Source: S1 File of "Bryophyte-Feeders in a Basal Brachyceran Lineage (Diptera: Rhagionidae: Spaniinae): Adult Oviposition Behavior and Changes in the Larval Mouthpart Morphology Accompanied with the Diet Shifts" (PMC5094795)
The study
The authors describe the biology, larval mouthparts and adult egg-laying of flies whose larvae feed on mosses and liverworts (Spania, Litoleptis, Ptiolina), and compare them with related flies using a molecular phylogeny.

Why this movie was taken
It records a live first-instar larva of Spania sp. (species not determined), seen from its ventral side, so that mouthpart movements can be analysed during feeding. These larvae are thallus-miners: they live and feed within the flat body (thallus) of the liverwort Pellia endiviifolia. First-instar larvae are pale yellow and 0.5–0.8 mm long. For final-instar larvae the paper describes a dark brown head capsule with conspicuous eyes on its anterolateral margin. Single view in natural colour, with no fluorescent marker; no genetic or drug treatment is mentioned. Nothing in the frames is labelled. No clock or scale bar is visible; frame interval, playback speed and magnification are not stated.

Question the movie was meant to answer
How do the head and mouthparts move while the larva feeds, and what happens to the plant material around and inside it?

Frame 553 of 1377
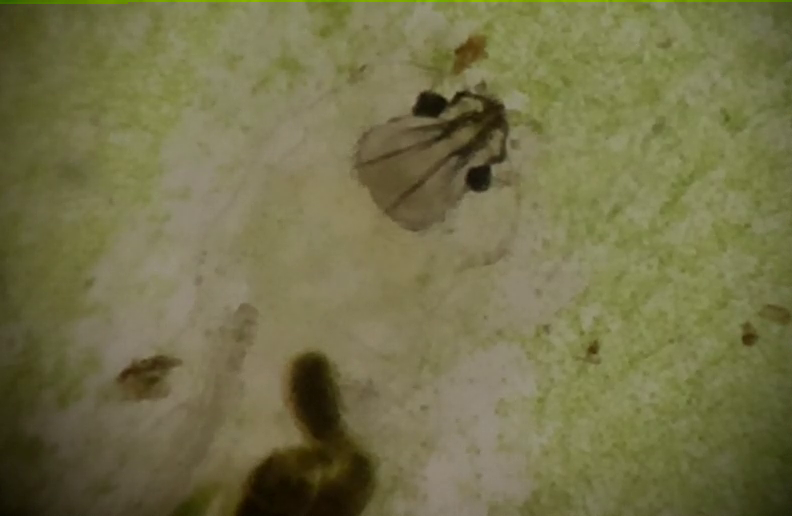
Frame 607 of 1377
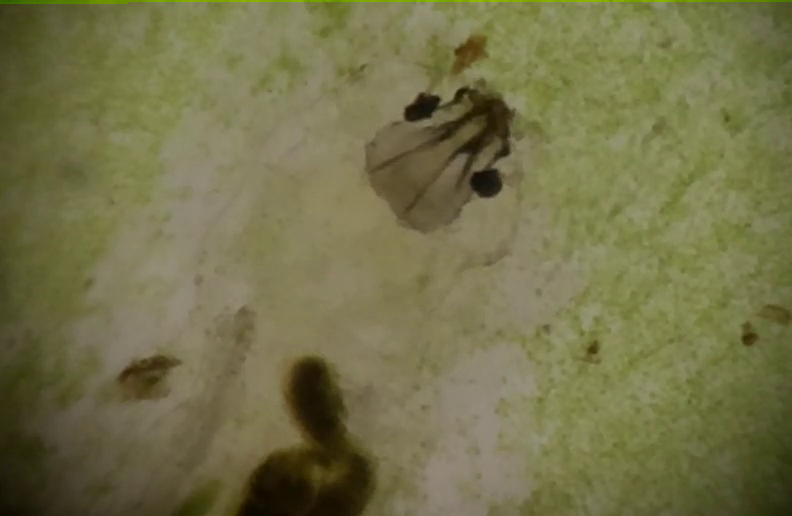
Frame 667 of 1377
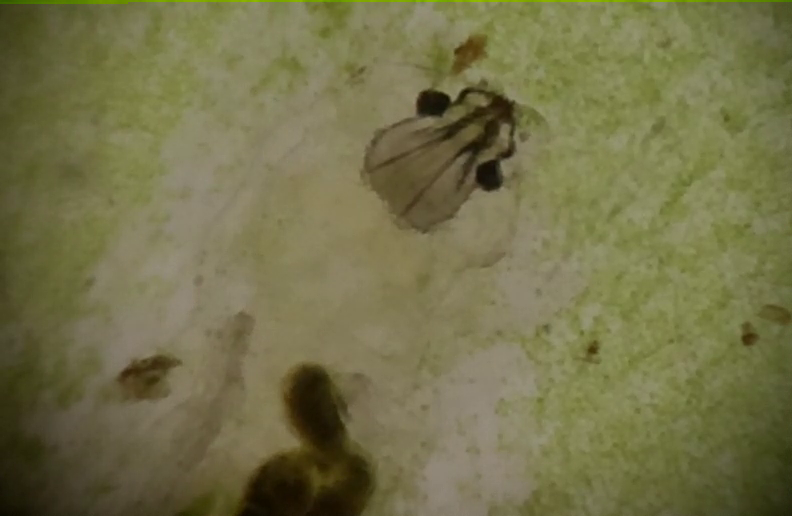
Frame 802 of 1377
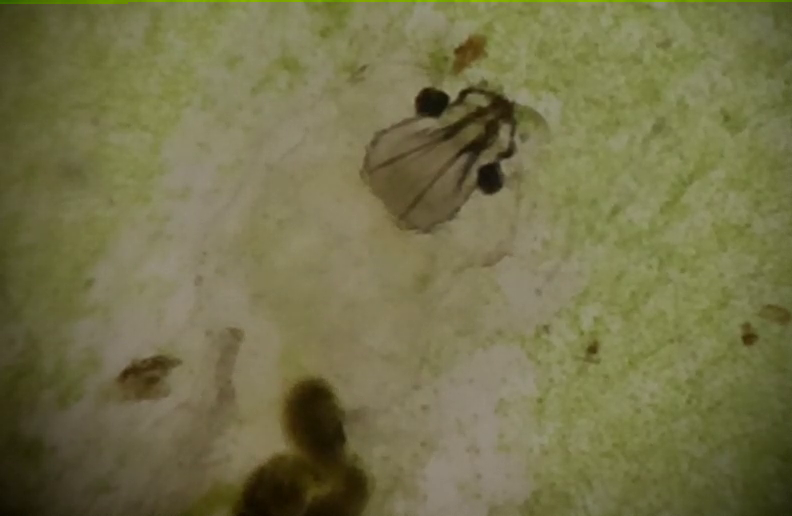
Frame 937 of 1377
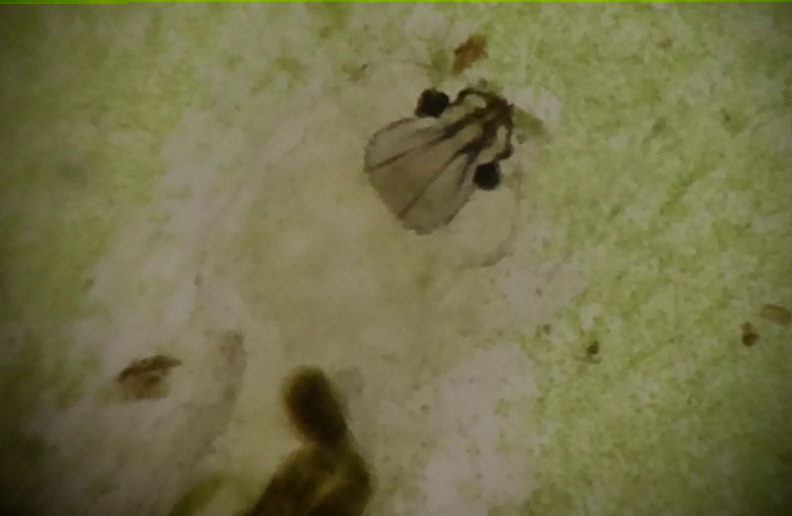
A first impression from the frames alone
Thallus loses green while the head is held still, not during the strokes. Seen: green tissue gathers at the mouthparts (421-607). After two quick strokes the head is held nearly still, and a pale gap opens at about 667-715, widens back to the mouthparts by about 890, then stays through 1375 while bracing strokes resume without clearly enlarging it. Neighbouring thallus does not darken to match. Inference: the strokes may loosen or tear tissue, and a separate hold phase may draw in tissue or cell contents. If so, feeding has two steps, mechanical work and then uptake. Tissue pulled beneath the opaque head, or slow elastic separation after the strokes, would look similar. This is one event in one larva, so the timing could be chance.

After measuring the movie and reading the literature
Liverwort empties while the larva holds still
In one film of one fly larva mining a liverwort, green tissue at the mouth cleared once, while the head was held still after two strokes, which fits the scrape-then-suck feeding its authors already described from this film.

What could not be tested comes first. No measurement here shows plant material entering the gut; a kymograph through the mouth and head resolved no green bolus. There is one larva, one movie and one clearing event, and the other movies show only adults.

The event itself is real. Eye tracking gives a mean head speed of 0.63 px per kept frame in the opening strokes and 0.79 in the strokes at 565-625, against 0.07-0.13 from 640 to 985. Green ahead of the mouth falls in two episodes, 58.8 to 48.8 (640-708) and 46.5 to 36.1 (790-887), with a stall between. About 96% of the final summed loss is present by 860-885. Far thallus stays level and drift is 0.15 px or less.

The timing rule is weaker than the event. Green fell in 2 of 6 still segments and 0 of 3 stroke bouts. Segments from one animal are not independent, and the counts alone could be chance. One still segment, 450-525, gained green (55.4 to 62.0), so part of what was later lost had first gathered there. In the opening strokes the mouth was also further from the measured patch.

Was the tissue swallowed or moved? At 860-885, local darkening at the mouth offsets 23% of the loss in blue, 58% in red and 91% in green light; by the end these are 16%, 24% and 36%. The late values favour removal, the early ones leave room for packing. Surrounding thallus does not shift coherently, and recoil fits poorly because loss restarts without new strokes. Compared with the start of the movie the net change is clear only in blue. I put suction at about 75%, displacement at about 17%.

The paper reports the two steps from this same file: scraping with the maxillo-mandibles, then imbibing fragments for a few minutes with mandibles adducted, passing through the oesophagus; the Discussion calls them mastication and suction. I had opened these passages before most measurements, so they were not blind. The idea is the authors' own. Drosophila larvae likewise have separate muscles for mouth hooks and pharyngeal pumping.

What remains is small. A curved arc at the mouth bulges in both losses and flattens in the stall, yet it also appears at 535-562 without loss. Its wobble is nominally rhythmic in both losses (p 0.019, 0.010), but 24 tests were run and neither survives correction. Arc gating is a lead, not a finding.

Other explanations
1. Tissue moved under the opaque head or packed at the mouth, not swallowed (about 17%). For: red and green-light optical density is offset by 58% and 91% at 860-885; no bolus is seen in the head. Against: offsets fall to 24% and 36% by the end, surrounding thallus does not shift, and the head is almost static. Not excluded.
2. Slow recoil or draining of cut cells after strokes (about 7%). For: loss follows the strokes at 565-625. Against: it stalls for about 75 frames, then resumes without strokes.
3. Light, focus, drift or codec artefact (under 1%). Against: flat controls, drift 0.15 px or less, and the codec jumps at 250, 499 and 748 do not match the losses.
Separate from these, the timing could be chance: one clearing event, 2 of 6 still segments against 0 of 3 stroke bouts.

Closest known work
PMC5094795 (opened, source) is nearest: same two-step feeding, same larva type, same file. Left as new: only the measured timing, the stall, and the green-gaining first hold, in one larva.
PMC4529123 (opened at passages): Drosophila larvae use separate muscles for mouth hooks, head tilt and pharyngeal pumping; different fly and diet, no plant clearing.
PMC9836506 (opened at passages): agromyzid liverwort miners; the passages give mandible anatomy, no feeding sequence.
PMC3677287 (not opened; listing only): sap-feeding moth leaf-miners.

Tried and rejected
Drift, lighting and codec steps as the cause. Optical flow for a bulk pull: none coherent in the hold, though weak where texture vanishes. Kymograph for a bolus in the head: none resolved. Rhythm: 24 edge-window tests, two nominal hits on the arc, none after correction. Other movies: no larvae. Not run, because the call allowance was used up: an autocorrelation-preserving surrogate for the rhythm, an objective arc-shape score, and an optical-density balance that follows the moving head.

